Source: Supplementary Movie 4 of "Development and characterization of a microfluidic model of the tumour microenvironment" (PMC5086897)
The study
The authors build a plastic microdevice with a central chamber (2000 µm wide, 250 µm deep) holding tumour cells in collagen hydrogel, flanked by two gel-free lateral microchannels (700 µm wide) that act as surrogate blood vessels. They use it to follow tumour cells, their surroundings and drug responses live.

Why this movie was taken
It tests whether the device can be used to study tumour and immune cells together. Human HCT-116 colon carcinoma cells expressing GFP (green) are embedded in collagen in the central chamber. Natural killer (NK) cells from healthy donors' blood, activated in culture and labelled with eFluor670, were perfused through one lateral microchannel; they appear to be the orange signal here, though the colour is not stated. The green-rich area on the right should be the central chamber and the dark area on the left the channel side. Single-panel fluorescence time-lapse; the printed clock runs from 0 to 155 min. No scale bar is given.

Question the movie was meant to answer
How do NK cells supplied from the channel behave over time in relation to the tumour cells in the gel?

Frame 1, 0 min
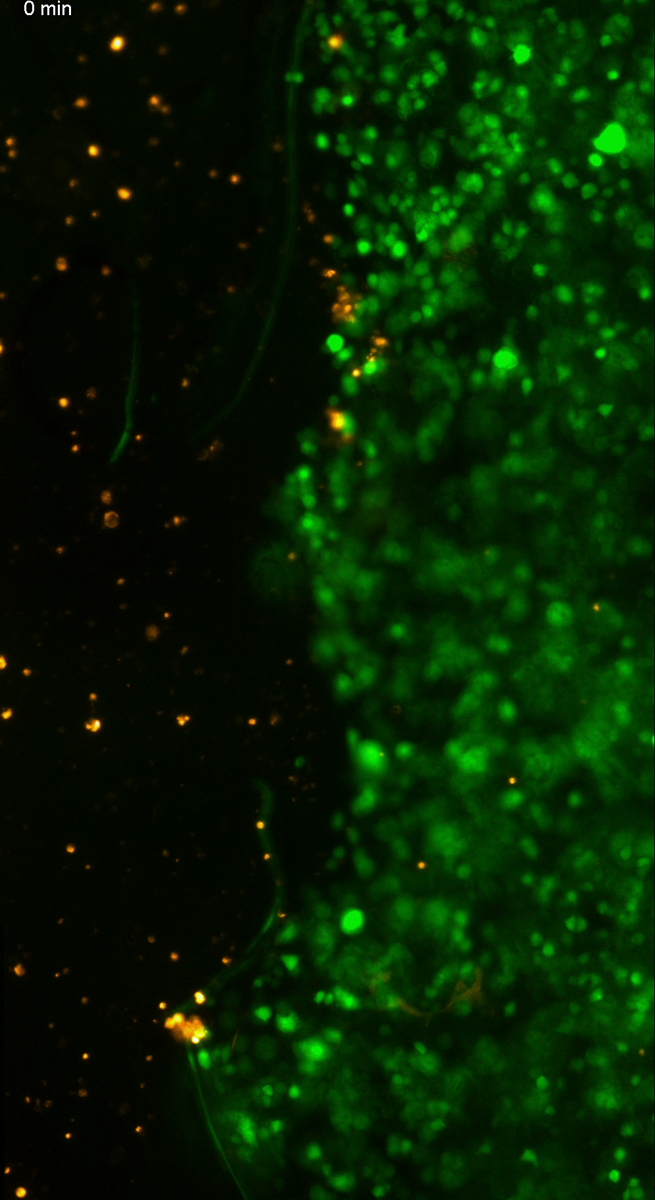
The system pits two human cell populations against each other across a collagen boundary. GFP-expressing HCT-116 colon carcinoma cells are packed into the hydrogel as a dense, mostly rounded population, and activated NK cells have been delivered through the neighbouring channel, which stands in for a blood vessel. NK cells are known to crawl through collagen by amoeboid movement, form synapses with target cells that lack inhibitory MHC-I or display stress ligands, and release perforin and granzymes. Tumour cells may also secrete chemokines that attract them. The experiment asks whether NK cells leave the channel, cross the gel edge and engage the tumour cells.

At the start, the two populations are still largely separate. Most eFluor670-labelled objects, presumably NK cells, lie singly in the channel, while a few clusters already sit against the tumour margin. These may have been carried or settled there during perfusion, so contact alone does not yet show homing. Only sparse labelled specks overlap the tumour mass, and their depth is uncertain in this projection-like view. The smallest specks could be debris from dead cells. GFP remains bright in many tumour cells, with no killing that a single frame could reveal; dimmer, blurred ones probably lie out of focus.

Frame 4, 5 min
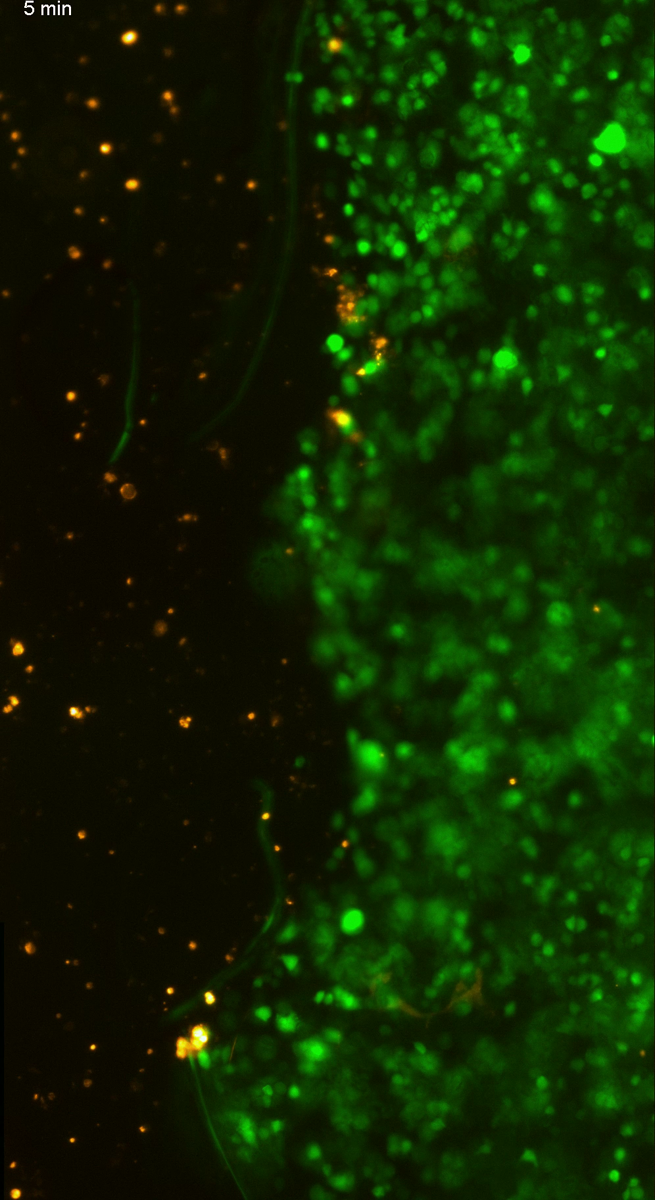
NK cells are still mostly being moved as a loose suspension, with little sign yet of active crawling. Many of the single cells in the channel shift by about a cell diameter or more in 5 min, largely in a shared direction toward the gel and slightly along it, though a few go elsewhere. Two labelled specks overlying the tumour stay put, so this is not a stage shift. Residual flow or convection probably carries the NK cells, and it could bring them to the gel edge without chemotaxis.

Over the lower tumour margin one NK cell goes the other way. It most likely travels about five cell diameters channelward in the first 2.5 min and under two in the next. Fast, quickly fading motion fits pressure relaxing after perfusion better than crawling.

The loose cluster at the lower gel edge regroups into a tighter clump beside GFP-positive tumour cells, which may reflect NK–NK adhesion and motility, or simply rolling. The clusters along the upper margin persist with small rearrangements, so those cells are probably held by matrix or tumour-cell contact. The GFP image repeats even its fine grain from 0 min, so it may be a still reference and cannot yet be used to judge killing.

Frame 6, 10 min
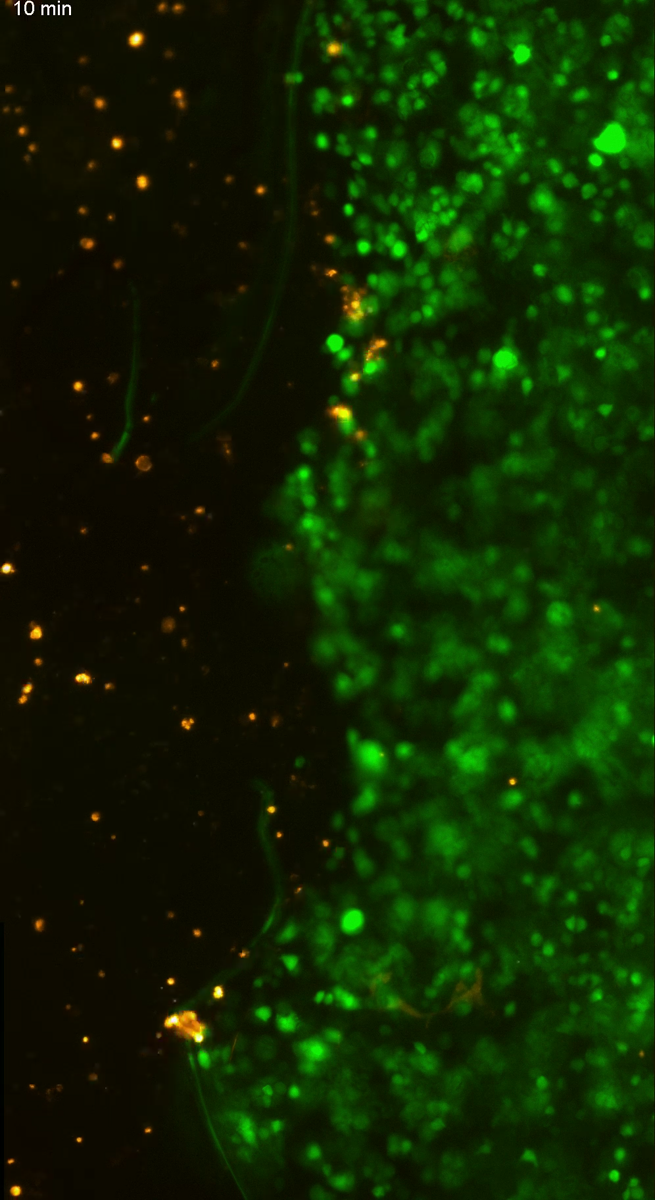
Two patterns of NK-cell movement are now easier to separate. Most cells in the channel still ride a shared drift toward the gel and along it, which is best explained by residual flow. The drift is uneven: a small triplet and a single cell in mid-channel barely move while neighbours pass, so those are probably stuck to a surface or lying in slower fluid.

One NK cell near the lower gel edge still does the opposite. It moves away from the tumour cells over both steps, but ever more slowly, by about one cell diameter and then less. This continues the decelerating channelward run that began over the tumour, so a fading backflow near the gel explains it at least as well as crawling.

The lower clump also shifts along the edge and slightly toward the channel while changing from compact to a stretched, irregular mass. That deformation weakens simple rolling and fits cells shuffling while adhering to one another, though a loose clump sheared by fluid could deform too. NK cells at the upper margin rearrange beside tumour cells without clearly entering the gel. The GFP image is again unchanged in fine detail, so it gives no reading on killing.

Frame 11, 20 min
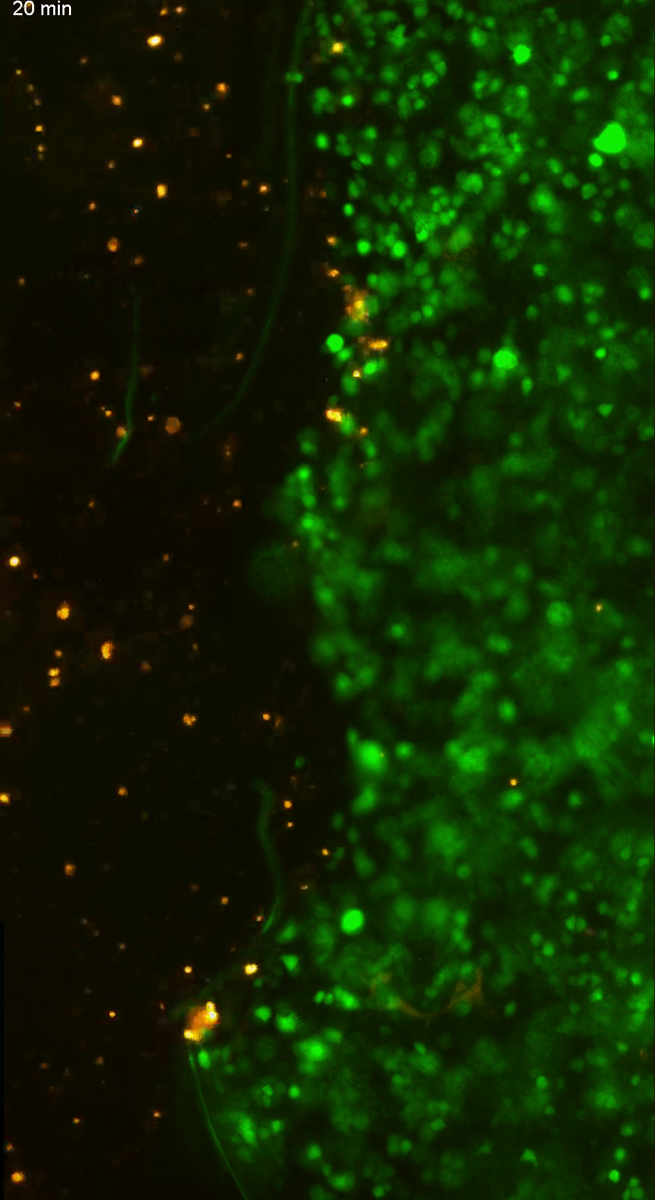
The channel keeps delivering NK cells to the gel edge, mostly by passive transport. Over 10 min, neighbouring free cells travel together by about two cell diameters. Those high in the channel head almost straight toward the gel, while those lower down also slide along it. Several cells nearest the gel move less, as expected if flow slows there or cells begin to adhere. The triplet stays nearly fixed, supporting surface attachment.

Over the tumour, motion is not uniform. The NK cell that had been retreating from the lower margin stops at about 15 min and starts back toward the gel. Meanwhile a fainter labelled body, seen deep in the tumour area at 15 min, moves about three cell diameters channelward by 20 min while the two specks stay put. Fluid moving through or over the gel could carry such bodies, and this one may have come from the far side.

At the lower edge, a bright pair moves along the margin toward tumour cells, changing outline on the way, but the drift runs the same way. The adjoining clump turns upright, then tightens and shifts back toward the gel. NK cells at the upper margin only change arrangement, consistent with local probing or adhesion. Labelled cells are thus moving over the tumour, though true invasion is unproven, and the unchanging GFP image cannot report killing.

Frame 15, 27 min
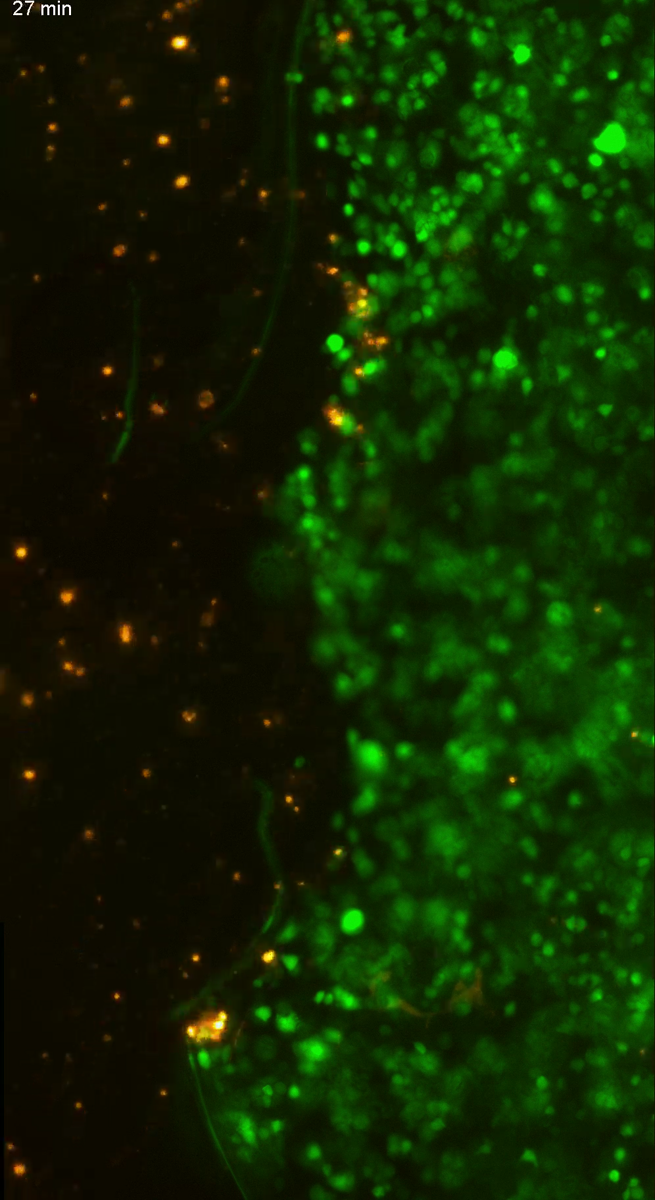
Passive delivery continues, but one NK cell now overlies a tumour cell. It starts just outside the lower gel edge, closes on a faint GFP-positive cell over about 5 min, and stays there in the last step. This is the cell that earlier ran channelward and turned back. Arrest after contact would fit adhesion and an early synapse, but the approach follows the general drift, and two cells overlapping at different depths could look the same.

Nearby, one NK cell catches up with another that barely moves, and they end up touching. This shows how cells held near the edge can seed small clusters. The bright pair also nears the tumour cells, while the large clump flattens from upright to sideways almost in place, favouring internal reshuffling over transport.

A bright labelled body enters the tumour area from the side far from this channel by 25 min. It and the fainter deep body both move channelward and slow markedly by 27 min, so they did not come from this channel's edge in these minutes. Their shared deceleration points to fluid motion in or over the gel. The GFP image is unchanged and cannot show whether the contacted cell is harmed.

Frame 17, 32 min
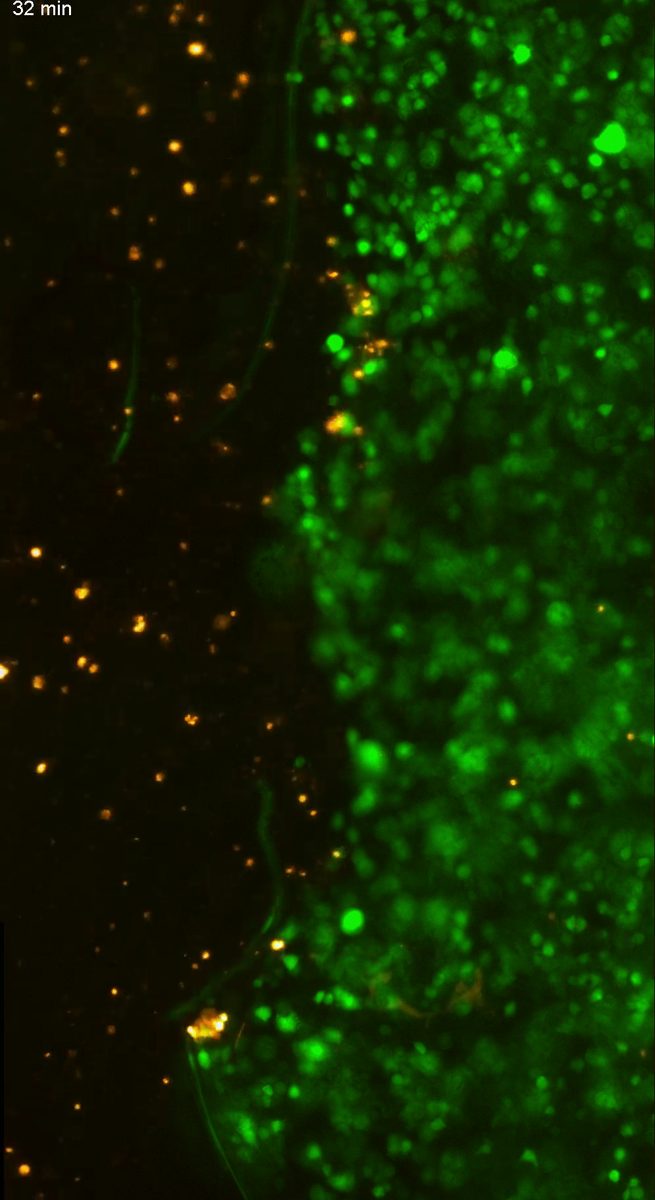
The NK cell on the faint GFP-positive tumour cell at the lower gel edge stays there while free NK cells just channelward keep moving. A stable synapse or matrix trapping is possible. However, both labelled bodies moving deeper in the tumour area nearly stall in the same minutes, without sharing that target, so a lull in fluid motion over the gel could also explain the pause.

The channel still carries NK cells toward the gel, by about a cell diameter over 5 min, and a bright new one enters from the far side. Many mid-channel cells now also slip upward along the edge while those highest up tend the other way, so the flow is not uniform. That pattern fits convection better than a chemokine gradient alone.

The bright pair advances along the lower margin and tightens beside tumour cells. The large clump holds its place and outline, so its reshuffling has slowed. At the upper margin, one small NK cluster shifts over a GFP-bright tumour cell, perhaps crawling on it. The two small specks within the tumour stay fixed, and the GFP image, unchanged so far, gives no information on killing.

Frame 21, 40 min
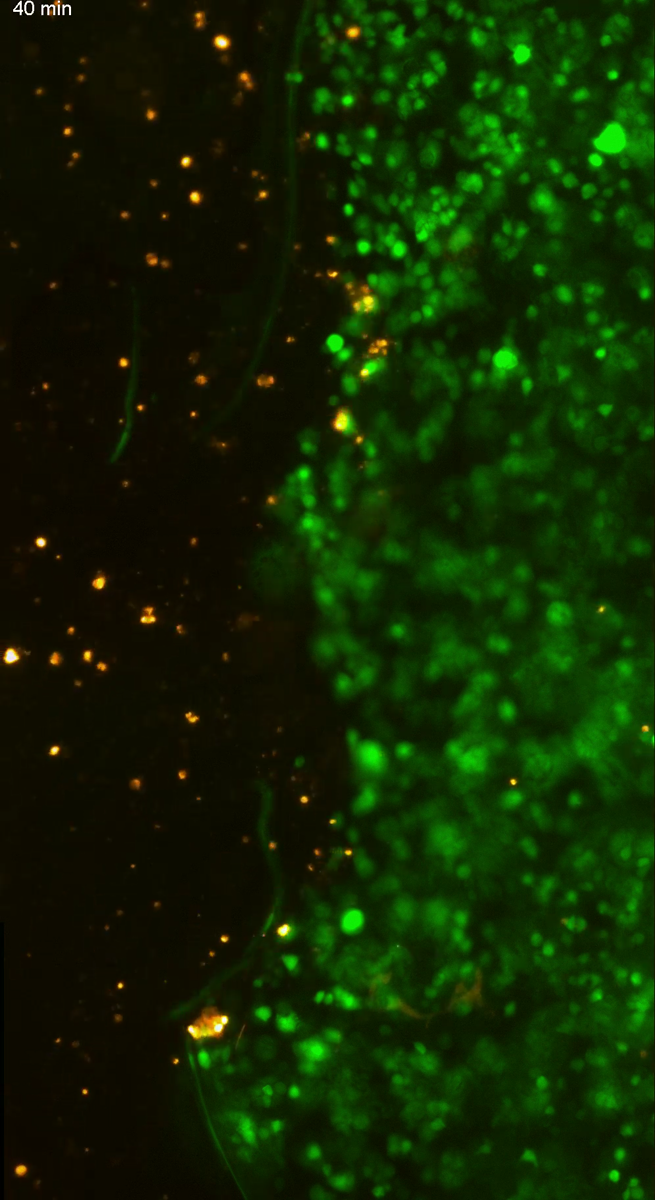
The most telling NK-cell behaviour is at the upper margin, where a small cluster abruptly changes shape. It stays stretched sideways beside a GFP-bright tumour cell until about 37 min, then draws into a compact upright body overlapping that cell by 40 min. Such quick rounding-up while anchored may reflect active, actomyosin-driven contraction or a cell crawling onto its target, though a clump swinging in weak flow could look similar.

In the channel, free NK cells high up drift gelward and downward while lower ones drift gelward and upward, so their paths converge on the margin. Seepage into the gel could explain this, and a chemokine source there is not excluded.

Over the tumour, three separate NK bodies now move gelward together. The one on the faint tumour cell leaves it by about a cell diameter, and the two deeper ones, which had run channelward and stalled, turn around between about 32 and 40 min. Cells far apart reversing to the same direction favours fluid carrying them over independent migration, although the specks nearby stay put. The lower clump is stable. The GFP image is still unchanged and cannot report killing.

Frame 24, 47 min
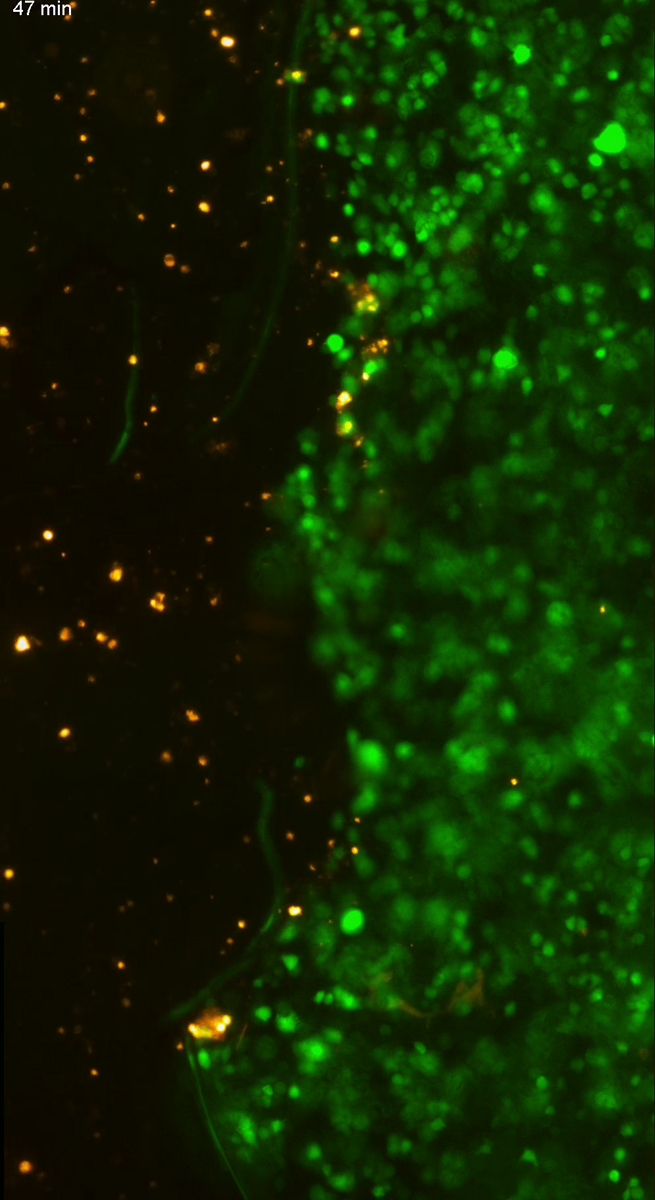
NK bodies move fast and reach new tumour cells at the upper gel edge. One near the top of the channel advances by about four cell diameters and ends overlapping a GFP-positive tumour cell. Another small NK group apparently crosses the remaining gap and lands on the tumour cell that the cluster covered at 40 min, although its identity between 42 and 45 min is inferred. Both outpace most neighbouring free NK cells, which drift about one cell diameter or less. Crawling is possible, but the gap, about four cell diameters in 2.5 min, would need over 15 µm/min at 10 µm per cell. Human NK cells in collagen averaged 3.2 µm/min, with means up to 9.4 (PMC6650390). Faster fluid at another depth fits better.

The anchored cluster leaves its tumour cell by 42 min, hopping about three cell diameters to the next one, then stretches sideways and turns partly back. Its engagement was thus brief and reversible, whether by probing or by being swung.

Deep in the tumour area, a labelled body keeps moving gelward by nearly two cell diameters, straight and steadily. At the lower edge, the bright pair slides along the margin with the drift, and the clump holds. The unchanging GFP image cannot show whether brief contact harmed a tumour cell.

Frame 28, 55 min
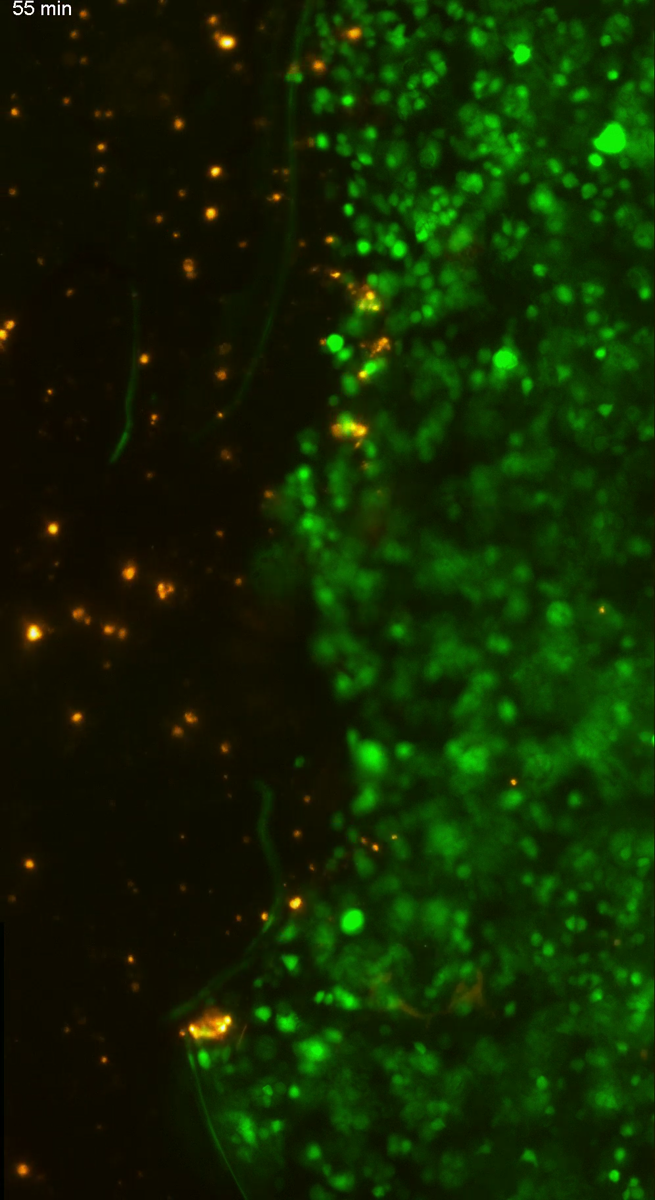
NK cells now press tighter against, and perhaps past, the tumour margin. On the upper-margin tumour cell, the stacked NK group swings sideways by 50 min, spreads across the target and then stays put with only small outline changes. Fast rearrangement followed by arrest would fit adhesion and possibly synapse formation.

At the lower edge, small labelled cells slip between GFP-positive cells. One or two advance gelward by two to three cell diameters, and one looks drawn out by 55 min, though poorer focus of the NK signal then makes shape unreliable. Far deeper, a labelled body keeps a straight gelward course, covering about three cell diameters at a similar pace. Cells so far apart moving in parallel suggests seepage through or over the gel as much as amoeboid squeezing.

Near the top, the NK cell that reached a tumour cell at 47 min appears to move beyond it, so that contact was probably brief. Free NK cells still drift gelward by about a cell diameter. A mid-channel triplet now drifts too; if it is the one seen earlier, its surface attachment was not lasting. The lower clump holds. The GFP image remains unchanged and does not report killing.

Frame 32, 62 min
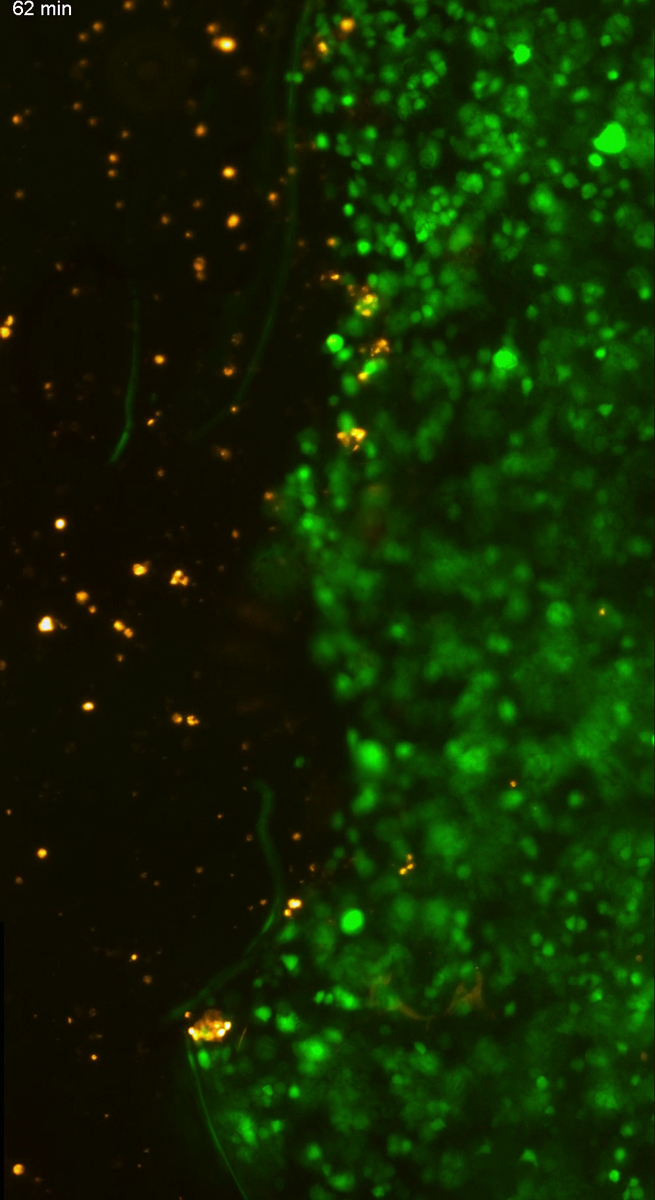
A small NK group at the lower edge advances steadily among GFP-positive tumour cells, gaining roughly two to three cell diameters gelward and along the edge. Nearby free NK cells in the channel move less and slip the opposite way along the edge, so channel drift alone explains this poorly. Yet two other labelled bodies, one beyond the group and one much deeper, travel the same way at a similar pace. A shared current through or over the gel is therefore at least as likely as active migration, and the group may be a loose clump riding it. The drawn-out cell I described at 55 min may have been part of this group, which sharper focus now resolves as three separate bodies.

Just channelward, a single NK cell closes on the stationary bright cells, slows and joins them, again showing adhesion seeding clusters. One upper-margin NK cluster draws in from its sideways spread without leaving its tumour cell.

Free cells mostly keep drifting gelward, but some at the bottom of the channel drift away. The large clump holds. The GFP image is unchanged and uninformative about killing.

